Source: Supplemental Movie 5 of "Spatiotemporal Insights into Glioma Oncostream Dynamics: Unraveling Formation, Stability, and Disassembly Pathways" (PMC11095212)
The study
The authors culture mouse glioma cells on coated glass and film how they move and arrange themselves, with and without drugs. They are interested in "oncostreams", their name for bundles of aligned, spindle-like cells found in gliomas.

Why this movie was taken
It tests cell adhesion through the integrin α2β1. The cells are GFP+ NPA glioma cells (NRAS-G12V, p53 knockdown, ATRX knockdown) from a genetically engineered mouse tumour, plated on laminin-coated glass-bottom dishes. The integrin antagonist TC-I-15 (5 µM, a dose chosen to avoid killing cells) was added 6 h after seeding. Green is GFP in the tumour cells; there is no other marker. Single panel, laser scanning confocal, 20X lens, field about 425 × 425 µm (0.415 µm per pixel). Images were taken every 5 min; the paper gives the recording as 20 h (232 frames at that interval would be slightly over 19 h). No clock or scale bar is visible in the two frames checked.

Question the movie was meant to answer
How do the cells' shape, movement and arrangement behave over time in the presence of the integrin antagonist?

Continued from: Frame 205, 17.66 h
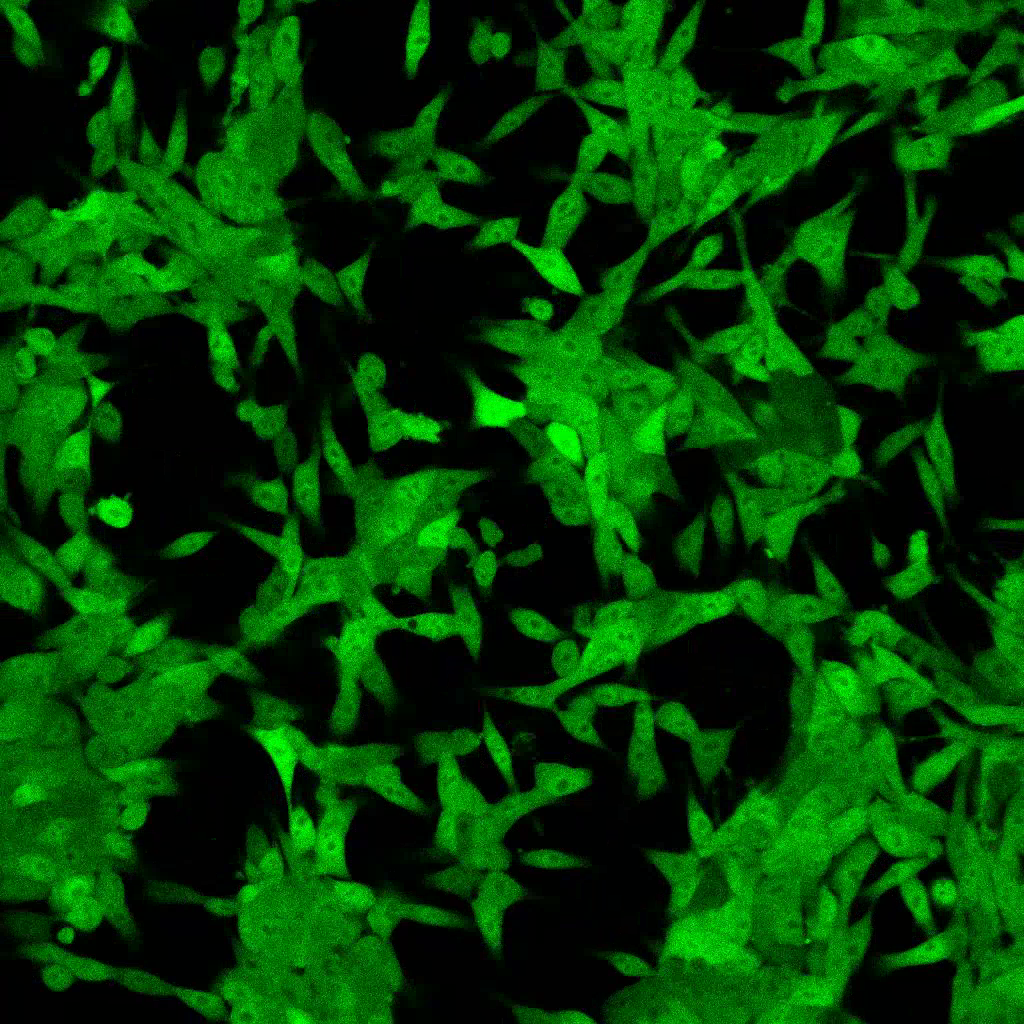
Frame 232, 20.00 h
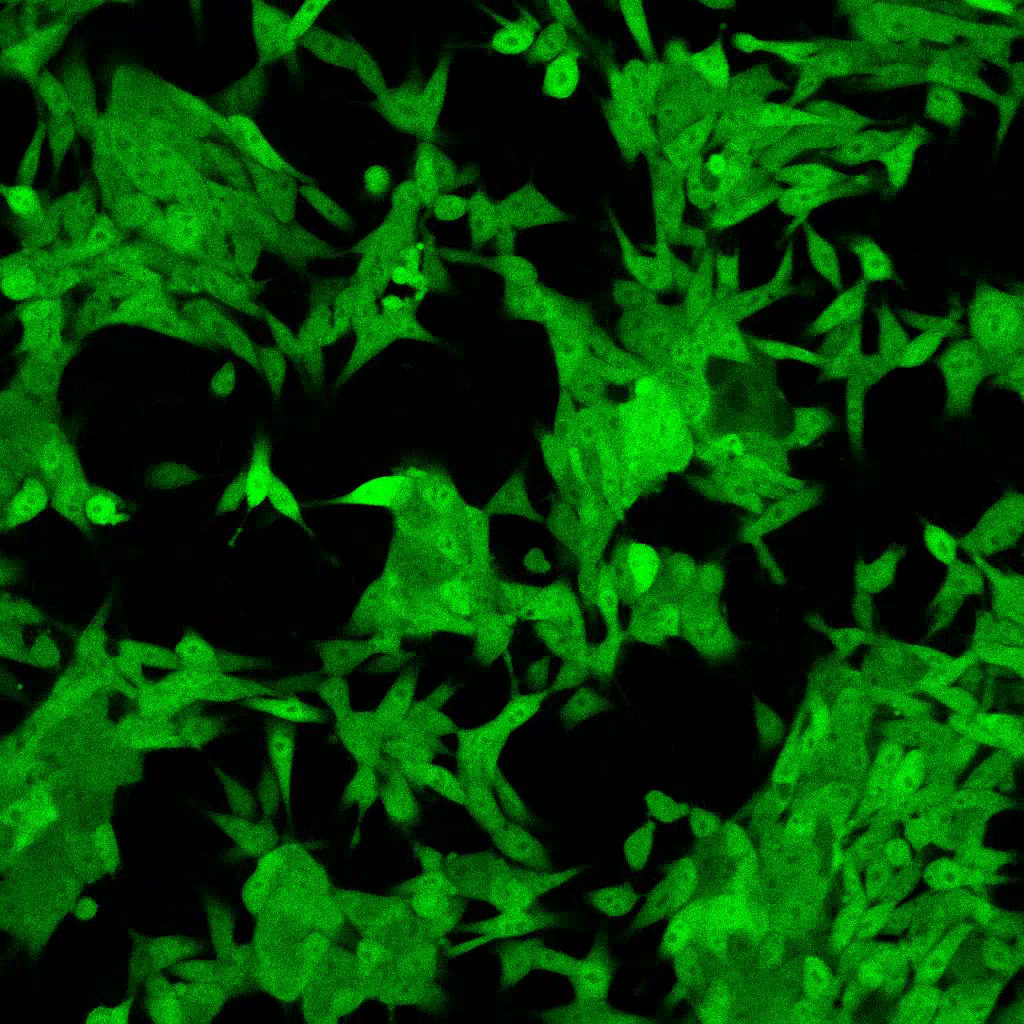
The glioma cells end up in thicker, touching groups separated by wider clearings, and they have slowed further, to a median of about 14 µm/h. Several chains linking groups at 17.66 h are lost, so the network I described is coarsening. Below centre, a chain of cells separating two clearings thins from about 19 h as one of its cells pulls free, and the two clearings join into one roughly 130 µm across by about 19.65–20.0 h. The freed cell is round by 19.22–19.57 h, splits at 19.65 h and is two cells by 19.74 h, so rounding for division probably helped to break a link already under tension. Contacts probably retain cells inside groups, though GFP cannot show junctions or force.

The two GFP-bright daughters seem to part. One crawls off the central sheet, joins the neighbouring cluster by 19.22 h and holds a long process into the clearing. The other is probably the bright oval cell still at the sheet's lower edge. Above the cluster, bright beads around a dark gap persist from 19.22 h, suggesting a cell breaking up in apoptosis.

The lower-right cells keep roughly shared axes locally, but directions differ between groups. Adhesion, polarisation and division thus continue without a field-spanning oncostream; without a matched untreated control, that absence cannot be assigned to the drug.

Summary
Glioma cells crawl by gripping laminin at the front, contracting, and releasing at the rear. Here they kept running that cycle with α2β1 antagonised, probably through other laminin receptors such as α6β1 or α3β1. At 0 h many cells were compact or blebbed; by 2.5 h most had spread into spindles or fans. From 2.5 to about 8 h they migrated with little coordination, at a median of about 35–40 µm/h, and parallel groups formed and dissolved. Between 8.05 and 8.14 h the field of view moved by about 230 µm; the overlapping cells match, so this was no change in the cells.

Movement peaked at about 50 µm/h near 9–10.5 h. From 10 to 15 h, cells alternated between blebbed, contracted and spindle shapes, often within 10–30 min. From about 15 h they slowed, to 20 and then 14 µm/h, as they gathered into touching groups; by 20 h these were thick sheets and strands around wide, arc-edged clearings. Clear divisions were completed at 3.6–3.7, 17.2–17.4 and 19.65–19.74 h, and a few cells shrank or broke up. The arc-edged clearings suggest that cohesion and contraction had come to shape the arrangement more than single-cell crawling, though no junction or force was measured.

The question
With the antagonist present, the cells spread, polarised, crawled and divided. Shapes stayed mixed and changed reversibly. Arrangement went from scattered cells (0.00 h) through transient parallel groups (2.5–4.6 and 8.7–9.1 h) to cohesive sheets and strands (15 to 20 h), while movement slowed to about a third of its peak. Some regions kept a shared axis, notably upper left from 14.5 to 15.2 h and lower right at 20.00 h, but local alignment never rose across the field and no single stream spanned it.

The movie answers the descriptive question clearly. It only partly addresses the role of α2β1, because it has no matched untreated control or readout of integrin block, and TC-I-15 also inhibits α1β1 [PMC8444087]. The paper's untreated companion films show why density matters: crowded cultures become strongly aligned, whereas the low-density culture stays about as disordered as this one. A glioma model likewise finds streams emerging at high density [PMC7244185]. Missing streams, blebbing and clustering here therefore cannot be assigned to the drug.

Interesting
1. Blebbed cells recover. Knobbly cells regained smooth, tapered shapes at about 11.7, 12.6 and 15.0 h, and a bright cell rounded fully near 6.2 h yet re-spread without dividing. Weak cortical attachment may be a reversible state rather than early death. I am fairly confident of the shape change, less so of identity in crowded places. Test with sparse labelling, an actin reporter, a caspase dye and myosin inhibition, beside vehicle controls.

2. Late clustering opens clearings as the cells slow. Thin links broke after 17.7 h while groups thickened, as if the cells were dewetting from the laminin: cohesion and contraction outcompeting adhesion. One link failed where a cell rounded up and divided (19.2–19.7 h), so mitosis may cut strained bridges. The pattern and slowing are measured, the mechanism a guess. Test by cadherin blocking, traction-force imaging, laser-cutting bridges, blocking mitosis and varying laminin density.

3. A giant GFP-bright cell crawls from about 11 h, rounds up by 15.3 h, shrinks, and fragments at 17.06–17.3 h. It could be polyploid after failed division, which p53 loss would tolerate for a time, or a product of fusion; a tight cluster is also possible. Its identity is less certain at 13–14 h, where it overlaps neighbours. Confidence in the final break-up is good, in its cause low. Test with nuclear and membrane markers, a caspase dye, and mixed two-colour cultures to detect fusion.

